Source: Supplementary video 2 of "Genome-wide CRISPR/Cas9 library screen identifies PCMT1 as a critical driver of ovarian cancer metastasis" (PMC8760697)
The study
The authors remove or overexpress PCMT1, a protein-repair methyltransferase, in cultured human ovarian cancer cells, mainly the SKOV3 line, and test what it does in cell attachment, movement and survival after detachment.

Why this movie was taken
It is one of a pair comparing focal adhesions in control (sgControl) and PCMT1-knockout (sgPCMT1) SKOV3 cells. From the file order and the text, this should be the control cell; the file's caption does not name the genotype, so this is not certain. The cell carries EGFP-tagged paxillin (green), a focal adhesion marker, and sits on a glass-bottom dish at 37 °C and 5% CO2. Single panel; the grid and frame are display overlays. The paper states one image every 5 min for 4 h; the file has about 25 frames, and its printed clock runs from 0 to 4 h, so about 10 min per frame. Scale bar 20 µm.

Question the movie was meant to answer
How do the paxillin-marked adhesions behave over time, and does the cell change shape or position?

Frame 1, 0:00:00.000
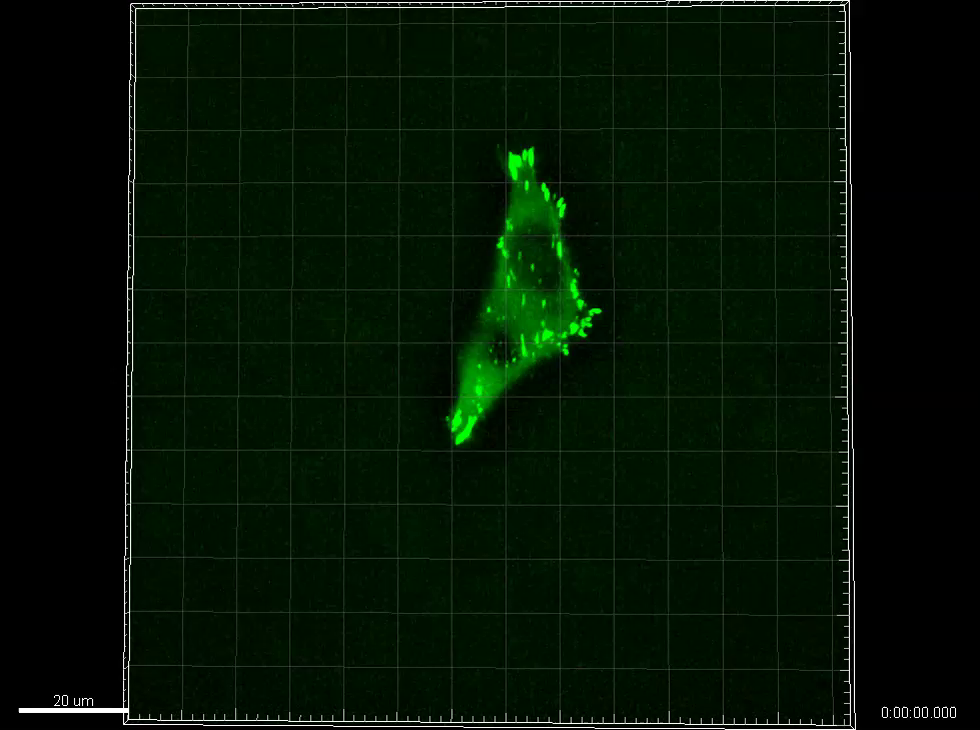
This SKOV3 ovarian cancer cell is holding itself stretched between anchored ends. EGFP-paxillin reports the anchors: paxillin is a scaffold that joins focal adhesions, where integrins bound to extracellular matrix on the glass connect through talin and vinculin to actin. In migrating cells generally, small adhesions form behind a protruding edge, and myosin-driven tension enlarges some of them. The cell pulls against these, then must dismantle or slide the rear ones to advance. The movie tests how quickly this cycle runs, probably in the control cell, as a reference for cells lacking PCMT1.

At the start the cell is spindle-shaped to triangular, roughly 55 µm long. Paxillin is concentrated in large, elongated plaques at its two narrow tips and in a cluster at a side corner, with smaller adhesions along the edges and beneath the body. The tip plaques lie roughly along the cell's long axis, and the edges run fairly straight between anchored sites, as expected if actomyosin is pulling on them. Diffuse signal is unassembled cytoplasmic paxillin. The larger of two dim areas, an oval of about 14 × 9 µm toward the upper tip, is probably the nucleus: in fibroblasts only about a tenth of paxillin is nuclear (PMC4895192). The smaller dim patch nearer the lower tip is dotted with adhesions and is less likely to be. The many short adhesions at the side corner could mark recent protrusion, but a single frame cannot separate growing from disassembling adhesions, or front from rear.

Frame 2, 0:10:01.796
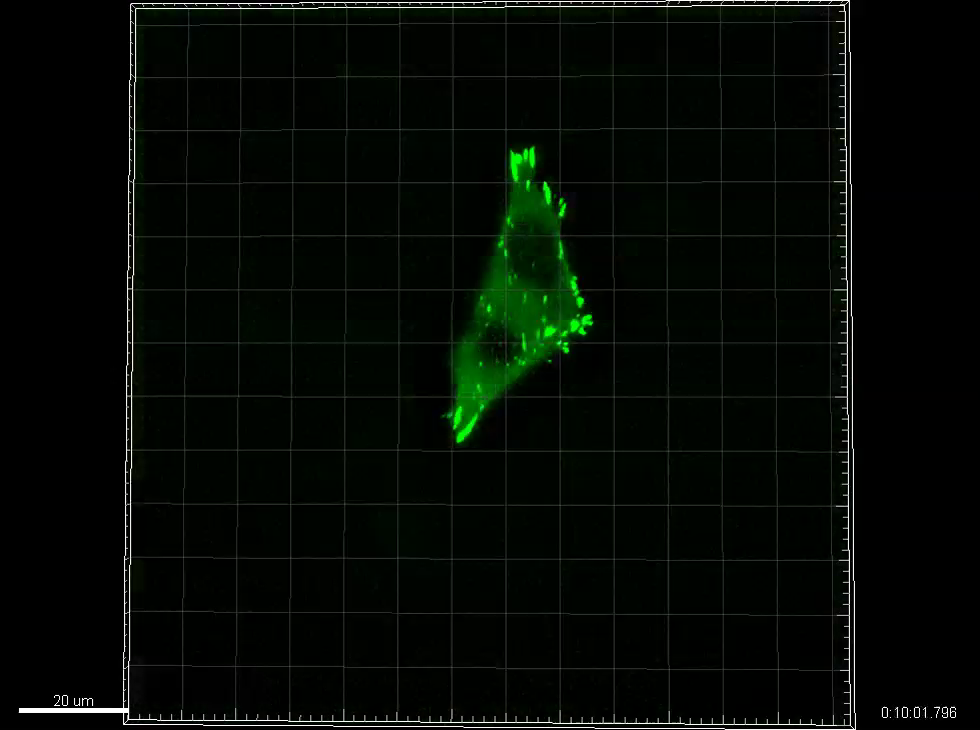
The cell keeps its main anchors while it remodels the weaker contacts between them. The large paxillin plaques at both tips hold their positions and orientation for 10 minutes, so they behave as stable adhesions still bearing the cell's long-axis tension. The side corner gives way slightly: its outermost adhesion is no longer at its earlier site, and the cluster's outer limit now lies 1–2 µm closer to the body. That fits local disassembly or inward sliding under actomyosin pull, and argues against this corner being an advancing front over this interval.

On the opposite flank, near the lower tip, the cell margin bulges outward by about 2 µm, and a small paxillin-positive spur now projects sideways beside the tip plaques. This could be an early protrusion testing new matrix. Several faint adhesions under the body and along the edges look weaker, but the whole image, including background, is dimmer, so their loss is uncertain.

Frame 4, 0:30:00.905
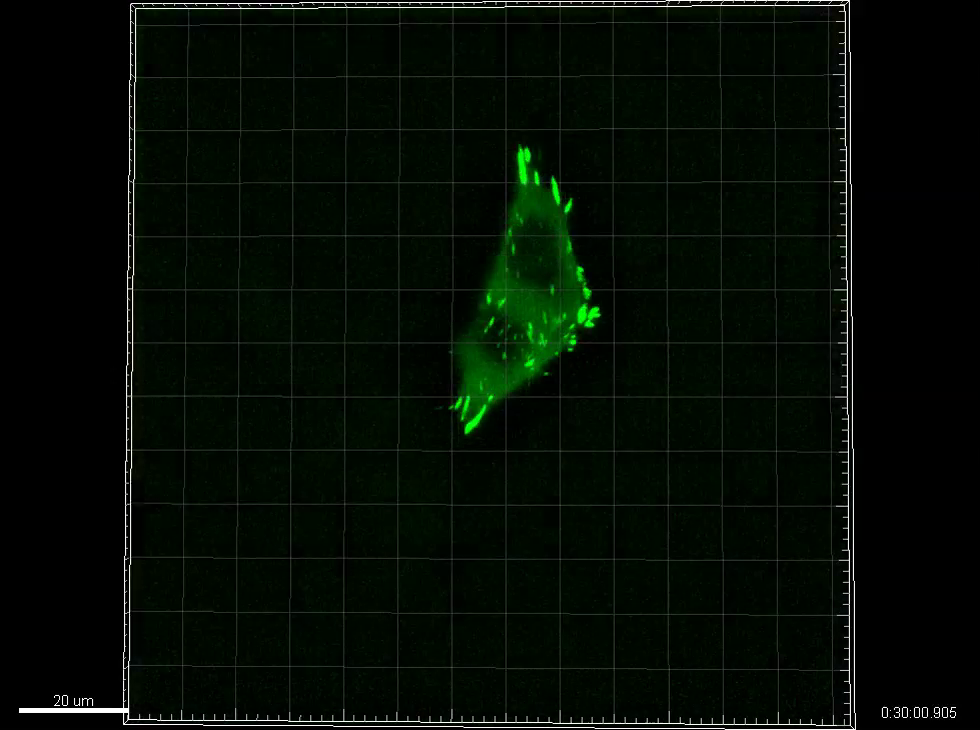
The cell is replacing its contacts site by site while staying anchored at the same three regions, so its attachment is maintained by turnover. At the upper tip, the paxillin plaque on the side-corner flank thins and then almost vanishes, mainly in the last 10 minutes, while its neighbour persists as a long streak. This looks like selective disassembly that leaves the remaining adhesions to carry the tension. An inner plaque near the side corner also breaks into small spots, but the corner's outer adhesions persist, so it is not steadily retracting.

Under the lower body, small paxillin puncta and short streaks multiply, suggesting new adhesion assembly, although an improving focus or signal could contribute. Beside the lower tip, the earlier spur is joined by narrow streaks and faint spots farther out, supporting local protrusion there. The margin between the side corner and the lower tip also fills out by 1–2 µm, with only tiny spots at its edge.

Nearly all anchors share a shift of about 1.5–2 µm, more likely stage drift than migration, but the upper ones lag, so the two ends draw about 2 µm closer. The dim oval toward the upper tip, probably the nucleus, moves about 1.5 µm toward the lower tip relative to the lower-tip and side-corner anchors.

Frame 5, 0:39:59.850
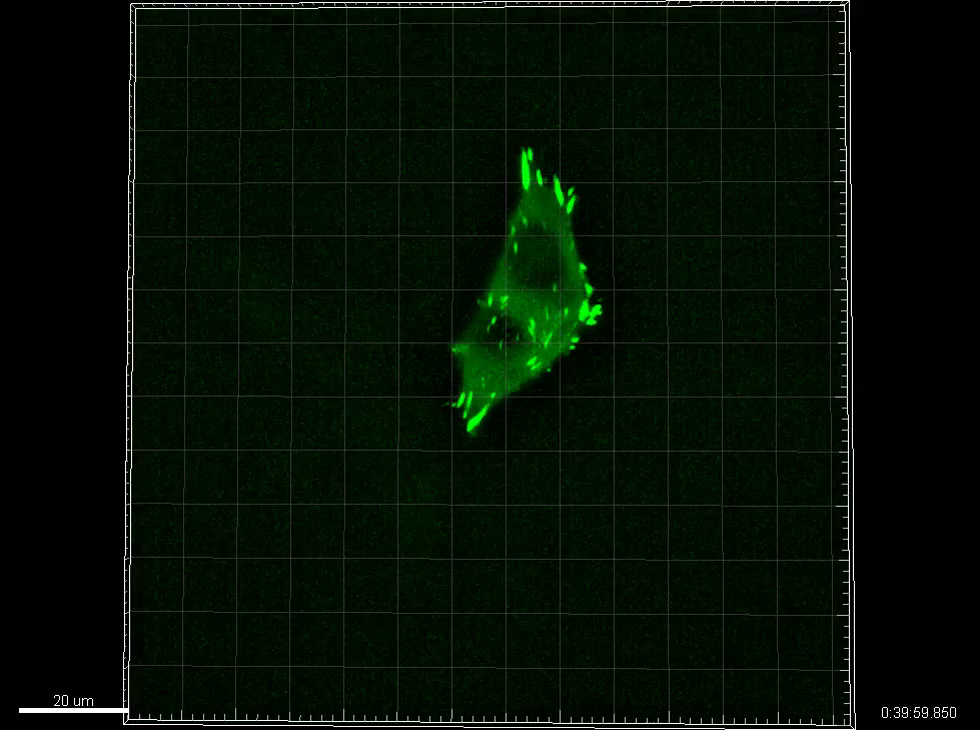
The cell appears to be turning part of its bulging flank into an anchored corner. The rounded bulge above the lower tip had only a faint paxillin spot at its edge. That site is now a sharp, paxillin-positive point, and the margin curves inward on both sides of it. This is what a nascent integrin adhesion would produce if it held while actomyosin pulled in the unanchored edge around it. The point itself barely advances, so this is local reshaping, not migration.

At the upper tip, a small paxillin spot appears beside the plaques on the side-corner flank, probably new assembly where an adhesion was recently lost. Under the lower body, many fine puncta have gone, leaving fewer, more distinct streaks. Most of the puncta that multiplied earlier were therefore short-lived, with some perhaps maturing or merging, although focus may contribute. The spur beside the lower tip has not extended further, so protrusion there has stalled. The tip plaques and side-corner cluster persist.

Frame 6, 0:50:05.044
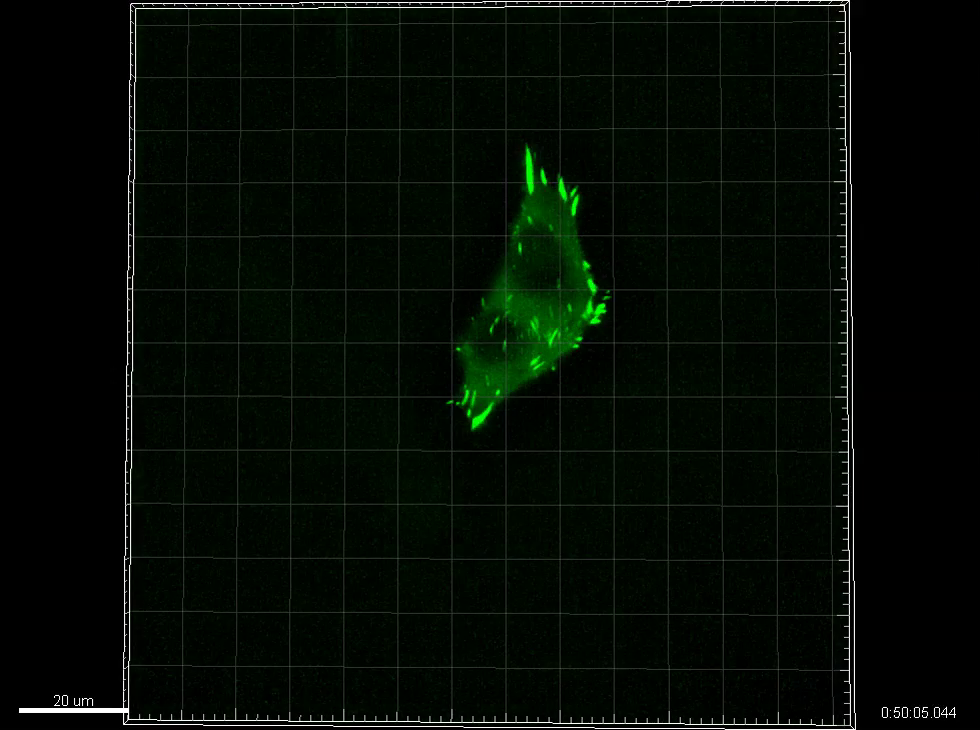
The cell keeps renewing individual contacts within nearly the same footprint while its nucleus shifts inside it. The dim oval that is probably the nucleus moves another 1 µm toward the lower tip relative to the lower-tip and side-corner anchors, about 2.5 µm since 0:30, keeping its area, with no tip retraction in this interval. Actomyosin or microtubule motors could be moving it; the movie reports neither. At the upper tip, the small adhesion beside the longest plaque has almost vanished while the plaque persists, another selective loss.

At the side corner, a formerly rounded adhesion is now a streak along the margin, and tiny paxillin spots sit roughly 1 µm farther out, probably new assembly under a small protrusion. So the corner is remodelling in both directions, not simply giving way. Beneath the lower body, one adhesion becomes a slightly longer streak, as expected if actomyosin tension is maturing it, whereas two near the opposite flank become thin.

The flank corner keeps a small paxillin spot but has not advanced; its wedge is less pronounced, so whether this anchor will mature is unclear. Beside the lower tip, the outermost spur contact is now a distinct dash, suggesting reinforcement with little extension. Tip and corner plaques shift together by under 1 µm, again more like stage drift than migration.

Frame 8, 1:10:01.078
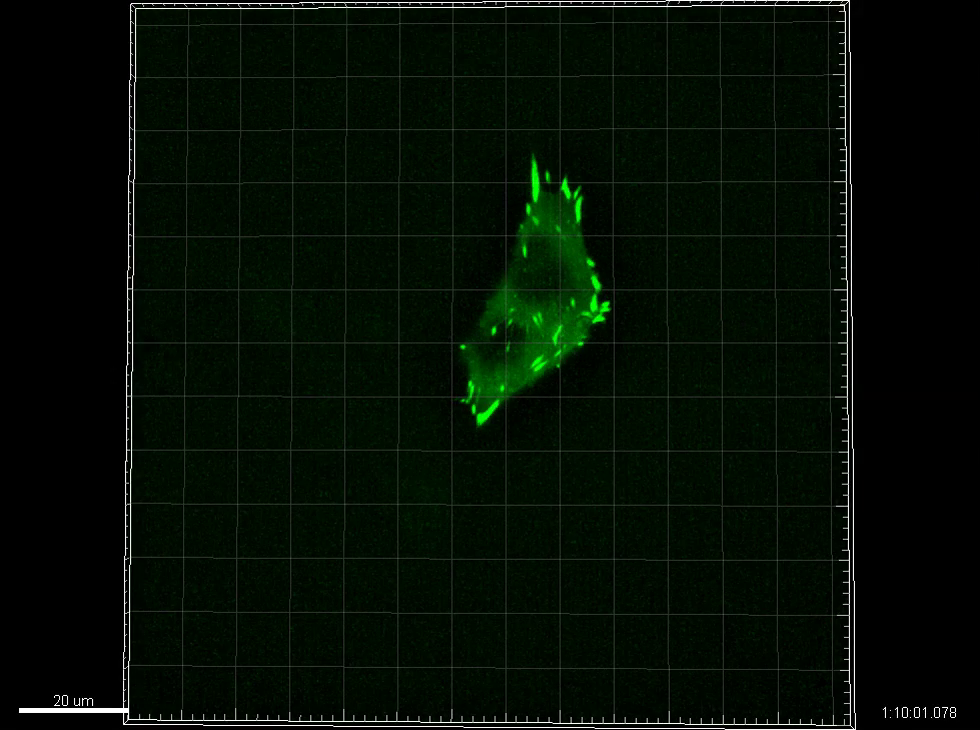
The cell is drawing in slightly along its long axis, and its interior is moving ahead of its upper tip. The longest paxillin plaque there moves about 2 µm toward the body relative to the other anchors, with only slight shortening, and the tip-to-tip distance shortens similarly. Because most other anchors share only a small common shift, drift cannot explain this. Actomyosin is probably pulling the plaque inward as its integrin bonds slip and re-form, although disassembly at its outer end with assembly at its inner end would look the same. The dim oval, probably the nucleus, travels just over 2 µm in the same direction, about 6 µm since 0:10, so the interior began shifting before the tip did. In glioma cells such nuclear movement can depend on myosin or on dynein (PMC3972233); which acts here is not shown.

The small adhesion beside the long plaque shrinks, while a brighter contact assembles just behind it on the opposite margin, perhaps sharing the load. The weakest outer contacts fail: the tiny spots at the side corner vanish within the first 10 minutes, and the outermost spur contact beside the lower tip is lost or pulled in, so its apparent reinforcement was temporary. The small flank anchor, by contrast, brightens and grows in place, as expected of an adhesion being reinforced, but the margin does not advance there. Retraction slightly exceeds protrusion here, without showing whether the upper tip is the rear.

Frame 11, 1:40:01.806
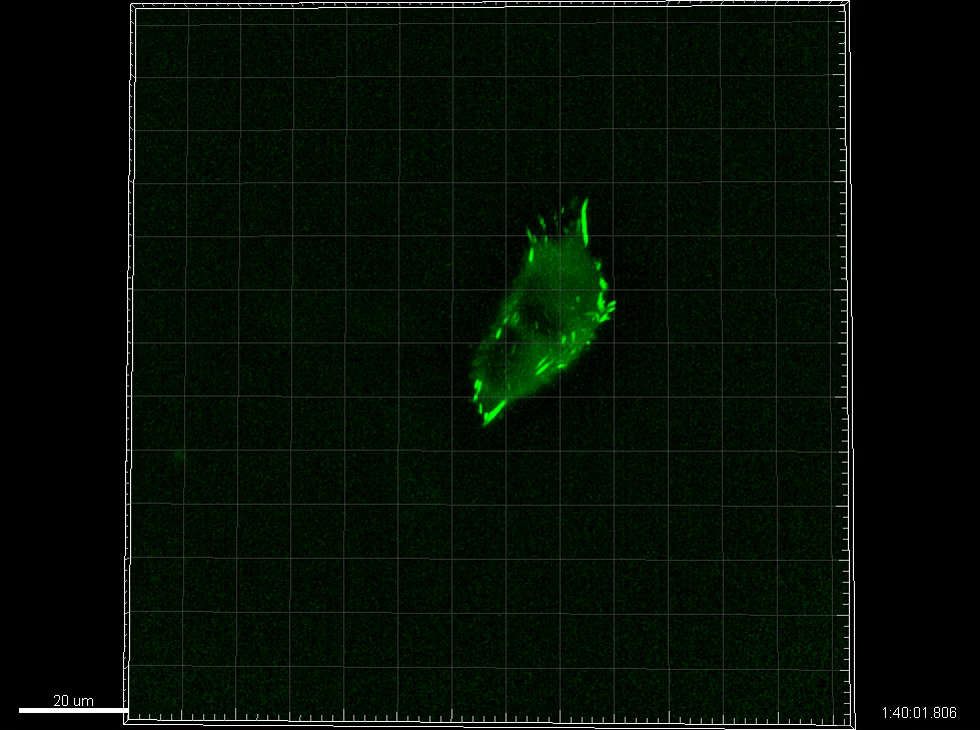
The cell is withdrawing its upper tip, and its main anchors there have failed. The longest paxillin plaque, on the flank opposite the side corner, dims and thins by 1:20, then breaks into small fragments by 1:30, mostly dim by 1:40; a second plaque, next to the surviving one, is largely lost by 1:30 as well. The body behind them retracts about 8 µm, fastest after 1:20, leaving fragments and small edge contacts beyond the diffuse cytoplasmic signal, probably in thin tail membrane. As these anchors fail, the plaque on the side-corner flank lengthens from about 5 to 9 µm, mainly at its body-facing end. It may be reinforced by load shifted onto it, though merging with neighbours could contribute.

The contents move with the retracting end. The dim oval, probably the nucleus, advances another 1.5 µm toward the lower tip by 1:20 with its size little changed; by 1:30 the brighter cytoplasm below it is lost and it merges with the lower dim patch, so its outline can no longer be followed.

The flank anchor and outer spur contacts also disappear, so neither matured, and that margin becomes rounder. The lower tip and side-corner plaques persist with only a shared shift of about 1 µm. The upper tip now behaves like a rear, but without any advance at the opposite tip this is contraction, not yet migration.

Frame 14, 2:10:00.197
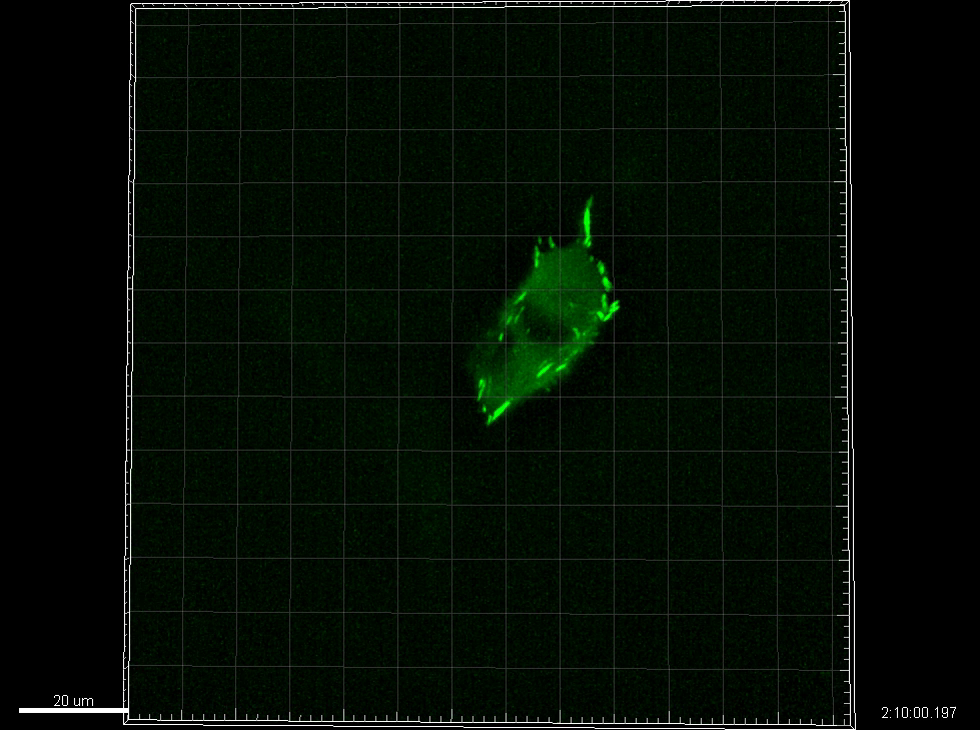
The cell has paused its retraction and is clearing the failed anchor. The paxillin fragments left beyond the upper end vanish within the first 10 minutes, so the old plaque's remains have disassembled, perhaps as thin tail membrane withdrew. The body edge then barely moves. It curves inward between a few short adhesions on one shoulder and the surviving long plaque, which still juts several micrometres beyond the body. That plaque ends at about its earlier length, although its outer end is now tapered and dim; a short streak beside it at 1:50 and 2:00 is later lost or merged. It probably still resists actomyosin pull, but has not been reinforced further.

Elsewhere, fine puncta thin out beneath the lower body, leaving two clear streaks, while a new streak assembles along the flank opposite the side corner. Lower-tip and side-corner plaques persist with a common shift under 1 µm, so there is no migration. Smooth, paxillin-rich cytoplasm now fills the space behind the retracted edge, where the dim oval used to be. The dim zone itself lies farther toward the lower tip, about 2 µm beyond its place at 1:40, and separates again from the patch beside it, but it is only about half the oval's earlier area. It may be the nucleus displaced toward the lower tip and partly out of focus.

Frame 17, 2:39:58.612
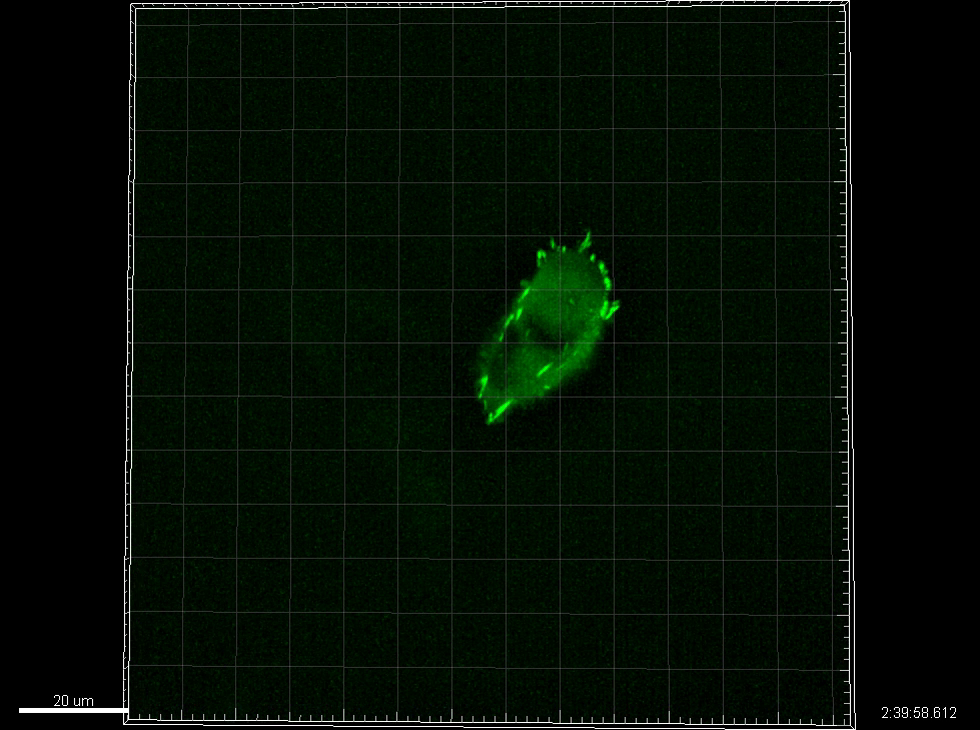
The cell is losing its last long anchor at the upper end, and it does so from the outside in. The surviving paxillin plaque shortens from about 9 to 4 µm in two steps, by 2:20 and after 2:30, while its inner end stays close to the body margin, moving inward by only about 1 µm. A plaque sliding inward intact would have kept its length, so outer-end disassembly, perhaps with the tail membrane peeling back, fits better. Its stub is now forked. The body edge barely retracts, probably because other contacts hold it: tiny paxillin spots now line that edge, and one shoulder adhesion becomes a compact plaque.

Beneath the lower body, one of the two clear streaks fades, so it was also temporary. The neighbouring margin below the side corner fills out by 1–2 µm without strong new adhesions, suggesting rounding rather than anchored protrusion. Lower-tip and side-corner plaques hold their positions. The cell is becoming more compact, still without migrating.

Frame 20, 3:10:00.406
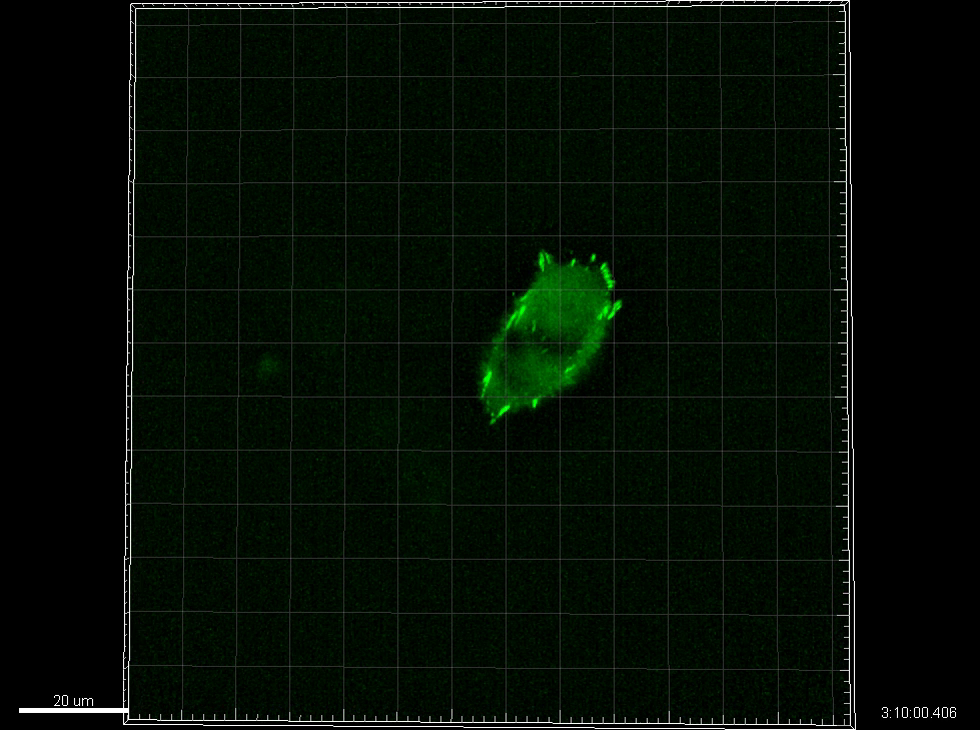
The cell has disassembled the last remnant of its long upper anchor and resumed contraction. The forked paxillin stub fades to a faint trace by 2:50 and is gone by 3:00, and the upper body edge withdraws about 3 µm, mostly by 3:00. It now curves inward between two anchored shoulders, with small spots left at or just beyond it. The plaque on the shoulder opposite the side corner barely moves, so it now juts from the body. It lengthens by 3:00, then forks and dims. That suggests it briefly took up load and may now be weakening, as the earlier anchors did. Toward the side corner, a row of short adhesions persists, probably sharing tension among several sites.

Beneath the lower body, the remaining clear streak shrinks and vanishes, while a compact adhesion assembles along the nearby margin and a short streak forms along the side-corner flank. The main lower-tip plaque halves in length, from about 7 to 3 µm, mainly by losing its outer end and leaving small spots at the tip, the first clear weakening there; the tip itself does not move inward. The side corner holds. The margin between it and the lower tip fills out by a further 0.5–1 µm. Attachment is shifting toward short, peripheral contacts, without anchored protrusion.

